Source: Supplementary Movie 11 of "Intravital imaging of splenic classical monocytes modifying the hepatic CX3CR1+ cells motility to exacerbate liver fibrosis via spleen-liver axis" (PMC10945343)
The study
The authors use intravital imaging in mice to study where CX3CR1+ cells (mostly monocytes and macrophages) sit and how they move in liver and spleen, in a model of liver fibrosis made by repeated carbon tetrachloride (CCl4) injections. Control mice receive oil.

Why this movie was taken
It is part of the cell-tracking experiments. In CX3CR1-KikGR mice, CX3CR1+ cells carry a protein that turns from green to red under 405 nm light. Only the spleen was illuminated, before the eighth injection; the exposed liver of the anaesthetised mouse was filmed 24 h later by spinning disk confocal (20x objective). Left panel: Oil; right panel: CCl4. Green: unconverted CX3CR1+ cells; red: CX3CR1+ cells converted in the spleen; blue: hepatic vessels (anti-CD31, AF647). The white box on the right marks a region chosen by the authors. White or pinkish signal is not explained. Clocks read min:s, from 00:00 to 20:00 (Oil) and 20:24 (CCl4). Scale bars 50 µm.

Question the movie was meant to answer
Are spleen-labelled cells found in the liver under each treatment, and if so, how do they behave relative to nearby green cells?

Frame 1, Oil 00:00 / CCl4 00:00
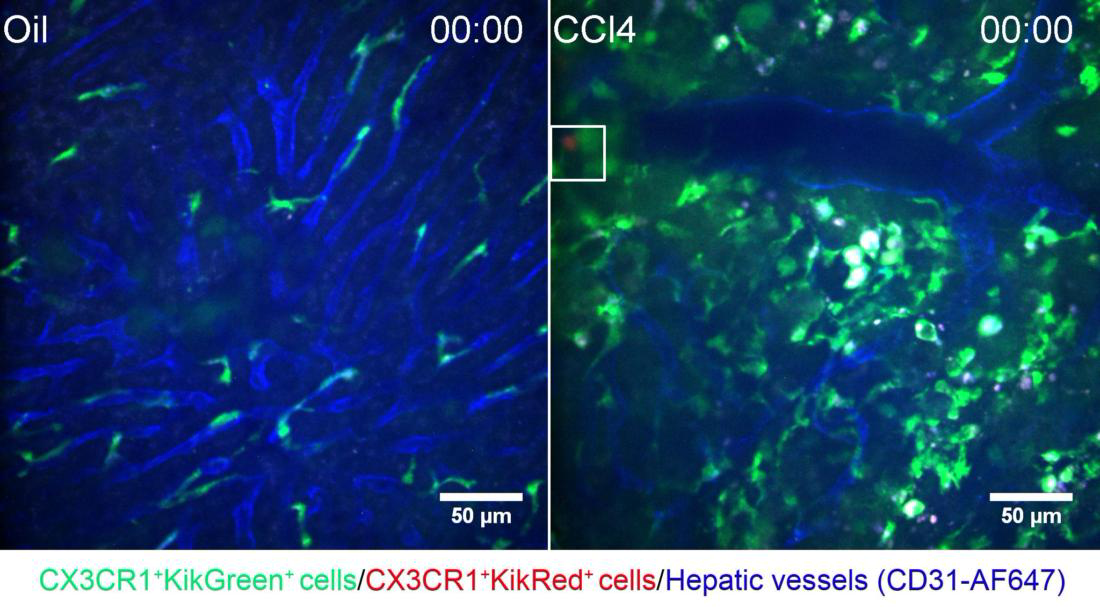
Blood leaving the spleen drains through the portal vein into the liver sinusoids, so splenic monocytes have a direct route into the liver. Photoconverting KikGR only in the spleen tests whether CX3CR1+ cells took that journey in the past 24 h. Conversion is irreversible, so a converted cell here reports earlier residence in or passage through the illuminated spleen, while an unconverted one has no proven origin.

In the oil-treated liver, sparse unconverted cells, slender or with a few processes, mostly lie along CD31-lined sinusoids. These sinusoids converge on a dim central area, probably around a vein, as in an intact lobule. I see no clear converted cell.

In the CCl4 liver, unconverted cells are far denser, crowding the tissue beside a large vessel as branched, irregular and rounded cells, while fewer ordered sinusoids are visible. CCl4 is known to kill pericentral hepatocytes and draw in monocytes, which fits this crowding, though one frame cannot separate recruitment from local expansion. The brightest rounded cells give signal in several channels, possibly from autofluorescent, debris-laden macrophages, so I do not count them as spleen-derived. The boxed area holds one small converted cell, about 8 µm across, whose signal stands out in the converted channel alone, so it is the best spleen-derived candidate. It lies flush against a broad, blurred unconverted cell; whether the two stay together is still unknown.

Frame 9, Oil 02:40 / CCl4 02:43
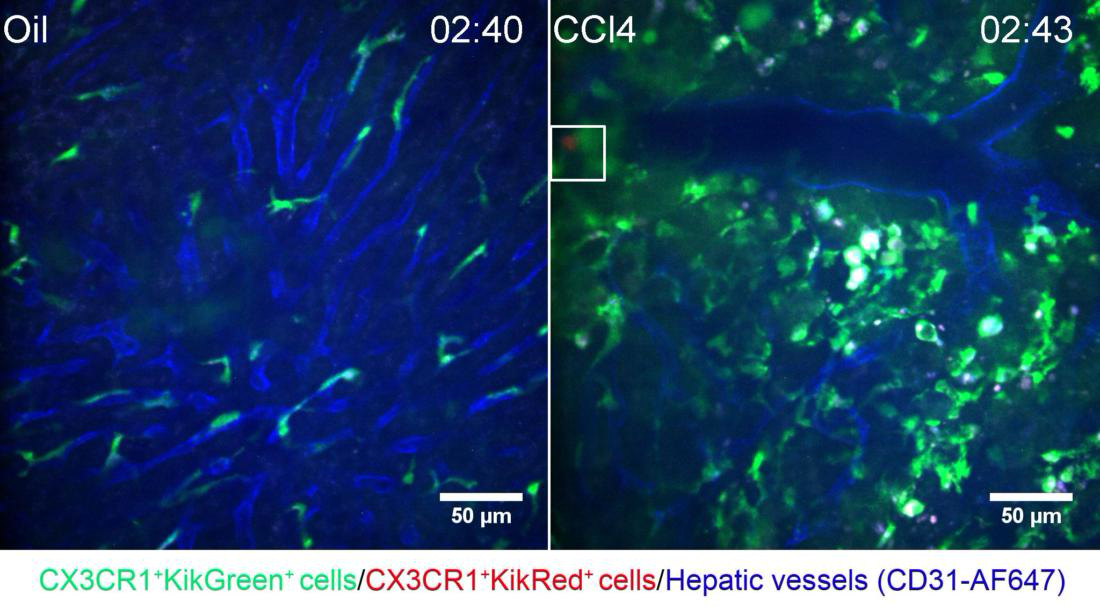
In the CCl4 liver, two populations of unconverted cells now separate: a mobile one in the blood vessels and a mostly settled one in the tissue. Around 00:20, rounded cells appear inside the large vessel and at its wall, and the one near the branch point is gone by 00:41. Another joins a cell that stays at the wall near the upper branch, rests beside it from about 01:22 to 02:02, and is gone by 02:22, as if the endothelium held it briefly. By 02:43 one occupies the side branch below. These are probably circulating monocytes, but with 20 s between images I cannot link the sightings into one path, tell flow direction, or claim that any cell left the vessel.

Beside the vessel, most branched cells and the bright rounded clusters hold their places, as expected of tissue macrophages or monocytes already lodged there. One just across the side branch draws the far end of a long process inward by roughly 10 µm.

The boxed converted cell also stays put, flush against the same blurred unconverted cell, so it is probably retained rather than passing through. One optical plane cannot show whether their membranes touch.

In the oil liver, cells remain along their sinusoids with no clear displacement, and I still see no converted cell.

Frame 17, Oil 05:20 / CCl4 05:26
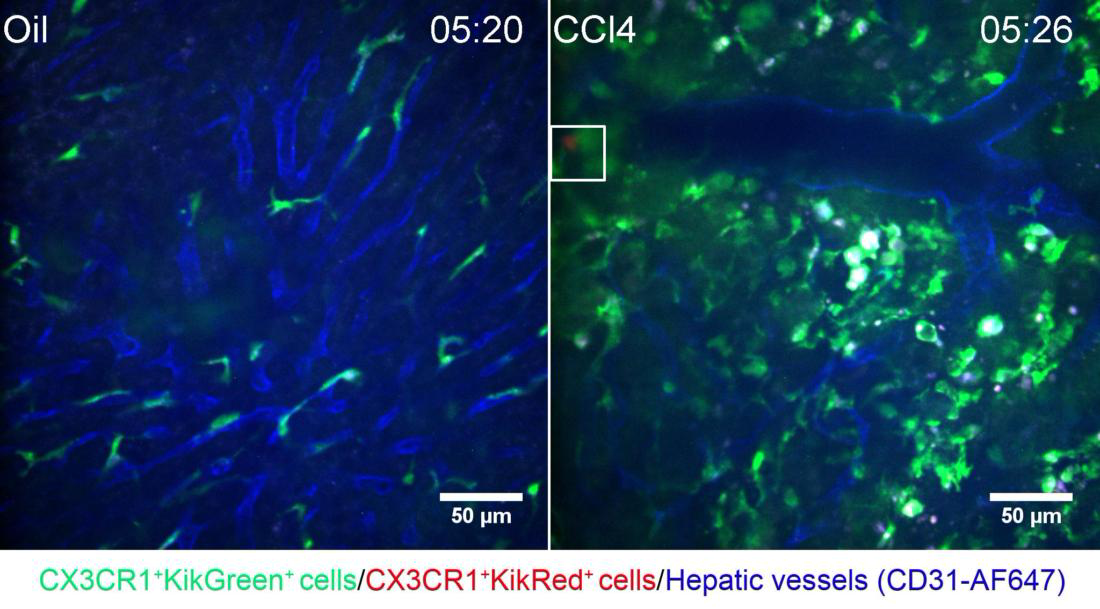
In the CCl4 liver, blood is still carrying unconverted cells past a largely settled tissue population. The cell in the side branch at 02:43 is gone by 03:03, so it was at most briefly held there. At 03:44 a faint streak lies along the large vessel's lumen and is absent by 04:04, probably a monocyte smeared by flow during the exposure. Its direction cannot be read from one image.

Settled does not mean inert. Just across the side branch, a cell goes on drawing in its long process, its far end closing by about 10 µm until it is a compact wedge against the rounded cells by 05:06. Beside it, a dimmer extension over CD31-lined endothelium thins and separates from the cluster by about 04:45-05:06, so it is probably a cell of its own. In the fork between the upper branch and the vessel's continuation, a tissue cell sends out a process by 03:24 that reaches toward the upper branch's wall by 04:45. Such actin-driven probing is typical of macrophages elsewhere.

The boxed converted cell stays in place, still flush against its blurred unconverted neighbour, which strengthens the case for retention. Oil-liver cells keep their places and none is converted.

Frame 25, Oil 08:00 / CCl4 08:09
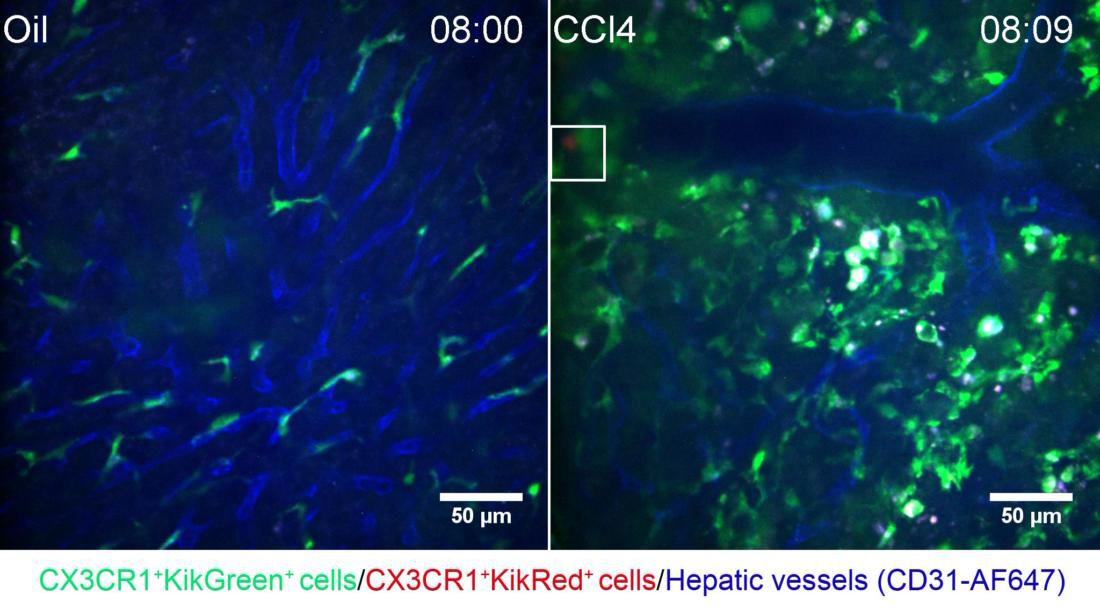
In the CCl4 liver, blood continues to deliver unconverted cells while others work along the vessel margins. One compact cell sits in the large vessel at the branch point at 07:08, absent at 06:48 and gone again by 07:28. Its sharp outline suggests a monocyte moving slowly or briefly held; one sighting gives neither direction nor evidence of exit.

The tissue cell in the fork follows its own process: by 06:27 its body has moved roughly 7 µm toward the upper branch, then it stops just outside the wall. Beyond the side branch, the dimmer cell over CD31-lined endothelium, already bent at 05:26, stretches out by 06:07-07:08 and takes a bracket-like form by 07:49-08:09, remaining near the same place. CX3CR1-high monocytes are known to crawl along endothelium, so it may be probing the wall, though a perivascular macrophage would look similar. In the angle between large vessel and side branch, another cell's arched arm strengthens by 07:28-07:49, while the wedge-shaped cell noted earlier contracts further.

The boxed converted cell and its blurred unconverted neighbour keep the same positions, still flush. Oil-liver cells keep their places, with no converted cell.

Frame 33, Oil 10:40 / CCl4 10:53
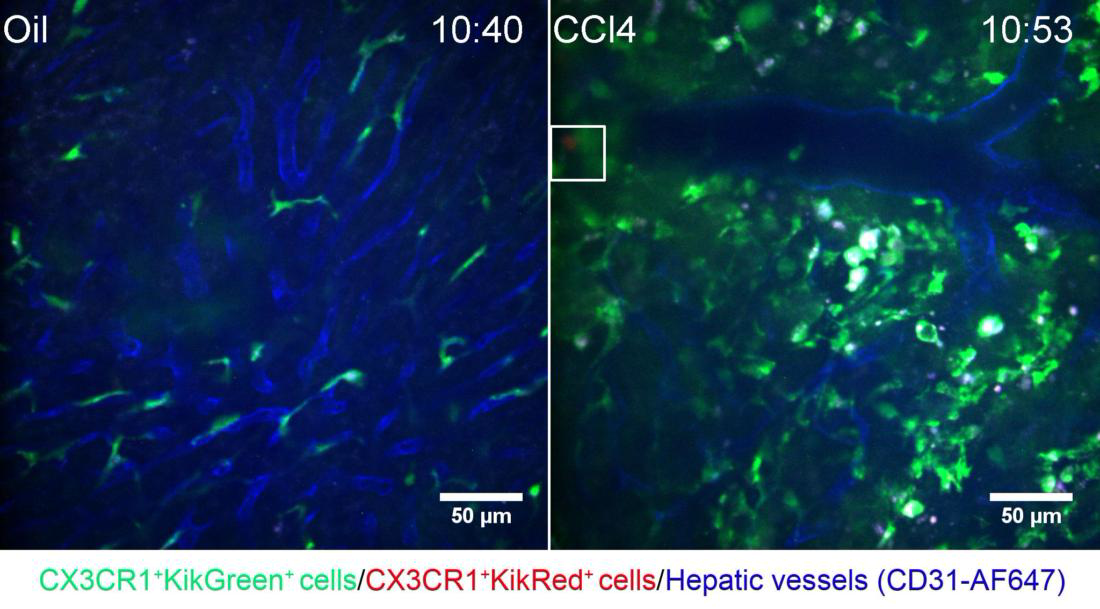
In the CCl4 liver, a tissue cell now pushes into the wall of a vessel. The cell waiting in the fork has a faint process toward the upper branch by 09:11. The process meets the CD31-lined wall at 09:51 and swells there by 10:12-10:53, while the body left in the tissue, about 11 µm away, shrinks. This dumbbell shape suggests a cell squeezing its contents through or along the endothelium toward the blood. A second cell arriving at the wall, or tilt out of focus, remains possible.

Inside the large vessel, an unconverted cell sits near the wall on the injured side from 08:50 to 09:31. By 09:51 a cell lies about 15 µm away, farther from the branch point, then shifts about 6 µm more and slows by 10:32. That first jump is faster than the 2-21 µm/min reported for crawling monocytes in mouse liver (PMC4072804), so it may have been swept briefly, or these may be two cells. Its later slowness suggests adhesion.

The bracket-like cell beyond the side branch flattens without leaving. The cell in the vessel angle shortens by 09:31, then renews its hook by 10:32.

The boxed converted cell stays flush against its blurred unconverted neighbour. Oil-liver cells keep their places, with no converted cell.

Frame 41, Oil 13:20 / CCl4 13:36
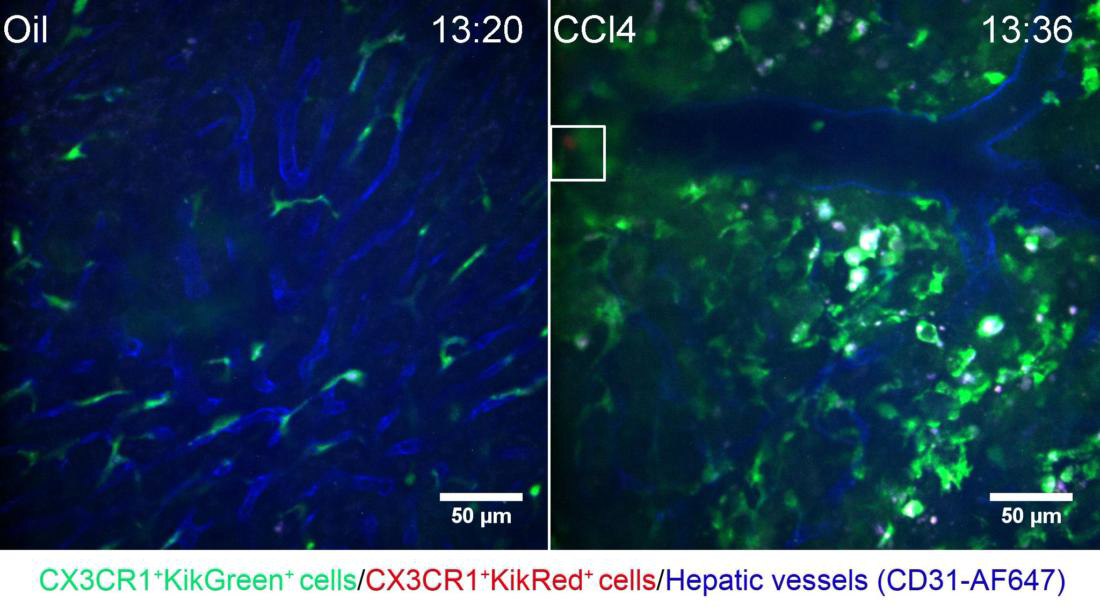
In the CCl4 liver, a tissue cell completes its move onto a vessel wall while another cell crawls across a vessel. The fork cell's remnant in the tissue is almost gone by 11:13 and absent by 11:33, when its signal is gathered at the upper branch's wall. From 12:14 it bulges to the luminal side, keeping a tail at the wall. This looks like passage from tissue toward blood, opposite to recruitment; monocyte-derived cells can leave atherosclerotic plaques in this direction (PMC4956249). A perivascular macrophage reaching through the endothelium would look similar.

The cell in the large vessel moves on from 11:13, covering about 25 µm by 13:15 at roughly 10 µm/min, in short steps with a slant toward the branch point. It dims in mid-vessel and brightens near the far margin, as expected if it crawls over a wall curving out of focus. That pace suits a patrolling monocyte.

Other cells pass faster: compact ones appear in the vessel's continuation at 12:14 and 13:15, and others at the branch point and far end at 12:35. Across the side branch, a tissue cell rounds up and dwindles by 13:36, through movement out of focus, death or engulfment.

The boxed converted cell stays flush against its blurred unconverted neighbour. Oil-liver cells keep their places.

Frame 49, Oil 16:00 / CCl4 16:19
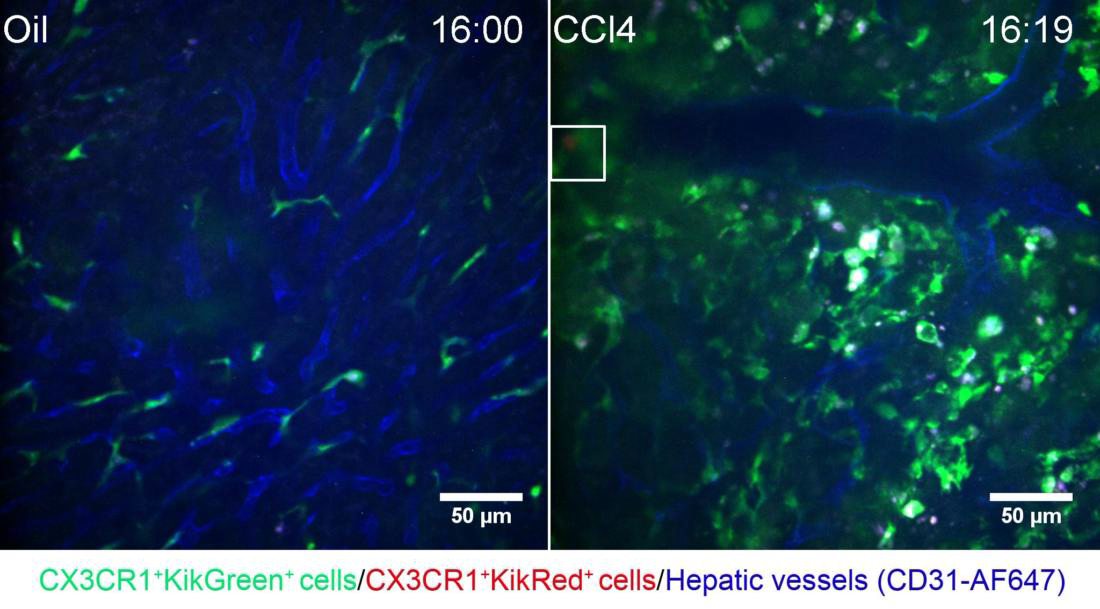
In the CCl4 liver, the unconverted cell followed across the large vessel reaches the margin farther from the injured tissue and spreads on it. It pauses about 8 µm short of the wall until 14:37, stretches toward it by 14:57, touches it around 15:18, and lies flattened along the CD31-lined margin from 15:59 to 16:19. Spreading without being swept off strengthens the reading of a monocyte crawling on endothelium, probably through integrin adhesion. It may be patrolling or preparing to exit, but no crossing is visible.

The cell that came from the tissue in the fork now lies mostly on the luminal side of the upper branch's wall by 13:56-14:37, with a thin tail still at the wall, then stretches along it by 15:18-16:19. It is not washed away, so it remains anchored.

Blood meanwhile carries faster cells past: single round ones at the branch point (13:56) and in the upper branch (14:57), then paired beaded streaks beside the wall (15:18), probably smeared by flow. They cannot be linked.

The cell in the vessel angle draws in its hook and lies parallel to the wall. The boxed converted cell stays flush against its blurred unconverted neighbour. Oil-liver cells keep their places.

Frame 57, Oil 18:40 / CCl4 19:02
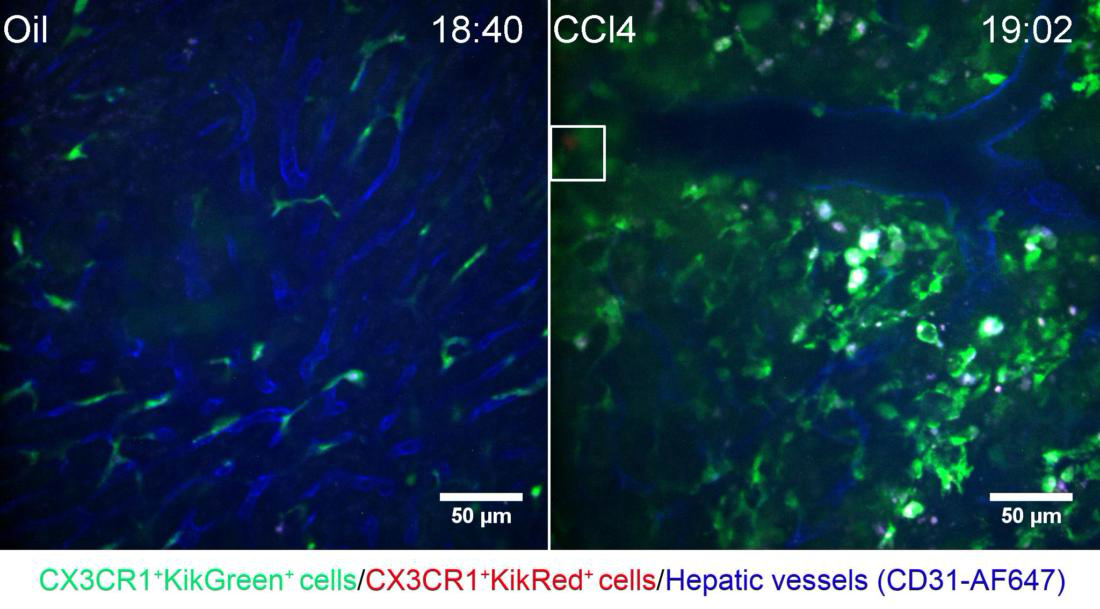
In the CCl4 liver, vessel walls now hold several unconverted cells while blood carries others past. The cell followed across the large vessel rounds up from its flattened shape by about 16:39-17:20, then stays at the same point on the far wall to 19:02. This fits a monocyte stalled on endothelium, its adhesion outlasting the crawling, but I see no exit. The fork cell on the upper branch's wall draws in its luminal arm and compacts against the wall by 18:22-18:42, so it too is probably adherent and has not entered the stream.

A bright cell in the vessel's continuation at 16:19 is gone by 16:39. At that moment the dimmer cell at the mouth of the side branch, there since early in the recording, appears to carry a bright arching extension, gone by 17:00. A passing cell that touched it, or a brief arm of its own, would both explain this.

In the vessel angle, the hooked cell thins to a line while a body about 15 µm along the wall grows by 17:20, perhaps one cell shifting its bulk. Beyond the side branch, a tissue cell draws in its long process by 18:42. The boxed converted cell stays flush against its blurred unconverted neighbour. Oil-liver cells keep their places.

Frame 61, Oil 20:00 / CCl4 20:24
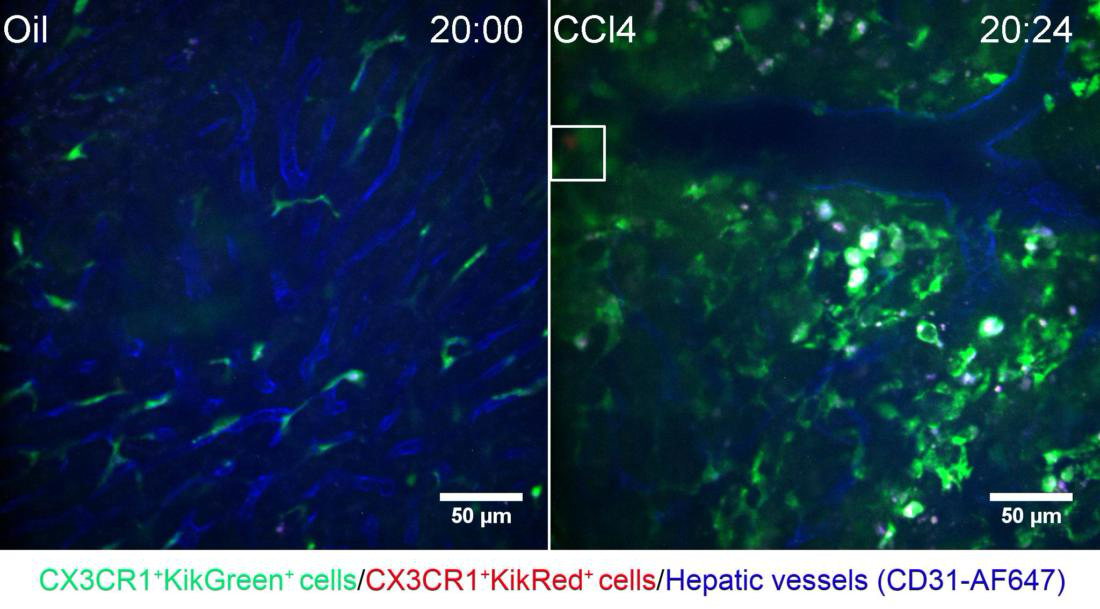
In the CCl4 liver, the unconverted cells on the vessel walls stay attached to the end. The one followed across the large vessel keeps its place on the far wall to 20:24, about four minutes after it last moved, and the dimmer cell at the side-branch mouth also holds. The fork cell narrows along the upper branch's endothelium by 20:04 without detaching, so adhesion persists while its shape changes. In the vessel angle, the cell under the wall keeps a thin process parallel to it, with little further change.

The boxed converted cell has held its position to within about 1 µm for 20 minutes, and so has the blurred unconverted cell flush against it. Their centres stay about 11 µm apart, so this is a lasting pairing, as expected of a spleen-derived cell retained beside a liver CX3CR1+ cell. Whether the membranes touch or signal cannot be seen. Oil-liver cells have kept their places, with no converted cell. One converted cell in one field supports the idea that splenic cells can reach fibrotic liver; it cannot give their numbers, or show that they never reach healthy liver.

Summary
Monocytes leaving the spleen can reach liver sinusoids through portal blood, and spleen-only photoconversion marks cells that were there 24 h earlier. In the oil liver, sparse, slender CX3CR1+ cells keep their places along CD31-lined sinusoids throughout.

The CCl4 liver holds far more cells, about three times as many in these fields. Most branched or rounded tissue cells stay put, though some draw in or renew processes (02:43-05:06, 09:31-10:32). In the vessels, unconverted cells appear and vanish between images, probably carried by blood. Others adhere: one crosses the large vessel from 10:53, nears the far margin by 13:15, lies flattened on it at 15:59-16:19, then rounds up and stays to 20:24. This suits a monocyte crawling and then arresting on endothelium. A tissue cell in the fork moves to the upper branch's wall (03:24-11:33) and comes to lie mostly on its luminal side by 13:56, apparently passing from tissue toward blood. The boxed converted cell holds position beside one unconverted cell from 00:00 to 20:24. Recruitment probably contributes to the crowding, but local expansion was not tested.

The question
The movie answers it partly. The CCl4 liver contains one small converted cell, boxed from 00:00 to 20:24; I see none in the oil liver. It moves by less than about 1 µm and lies flush against a broad, blurred unconverted cell that is equally still, their centres about 11 µm apart. That lasting pairing is what a stable interaction would look like, but one plane cannot prove membrane contact or signalling. In another fibrotic-liver recording from the study, a converted cell appears and vanishes at different places among unconverted cells, so staying put is not the only behaviour. The boxed cell's signal fades as the recording bleaches; it lies in the converted channel alone, which makes autofluorescence less likely. Multi-channel cells could hide others. One field per treatment cannot establish frequency, absence in oil, or typical behaviour, and the movie shows neither route nor arrival.

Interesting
1. An unconverted cell crosses the large vessel at roughly 10 µm/min (10:53-13:15), then stalls on the wall. Crawling monocytes in mouse liver average 7 µm/min (PMC4072804), so it could be a patrolling monocyte arrested by inflamed endothelium. I am fairly sure of the crawling, less of the cause. Faster z-stacks with a plasma dye, Ly6C labelling and LFA-1 blockade would test it.

2. Rounded cells beside the large vessel give signal in several channels and barely move. They may be macrophages loaded with lipofuscin or hepatocyte debris, which would also complicate counting converted cells. I am moderately sure they are stable, unsure of their content. Spectral imaging of CCl4-treated, reporter-negative and unconverted mice, plus lipid and lysosome stains, would help.

3. A tissue cell meets the upper branch's wall at 09:51, empties from the tissue by 11:33 and bulges to the luminal side. It may be reverse transmigration, known for monocyte-derived cells in plaques (PMC4956249), or a perivascular macrophage sampling blood, as in skin (PMC4961461). The shift is fairly certain, true crossing tentative. Z-stacks with luminal dye, or converting single perivascular cells and looking for them in blood, would test it.

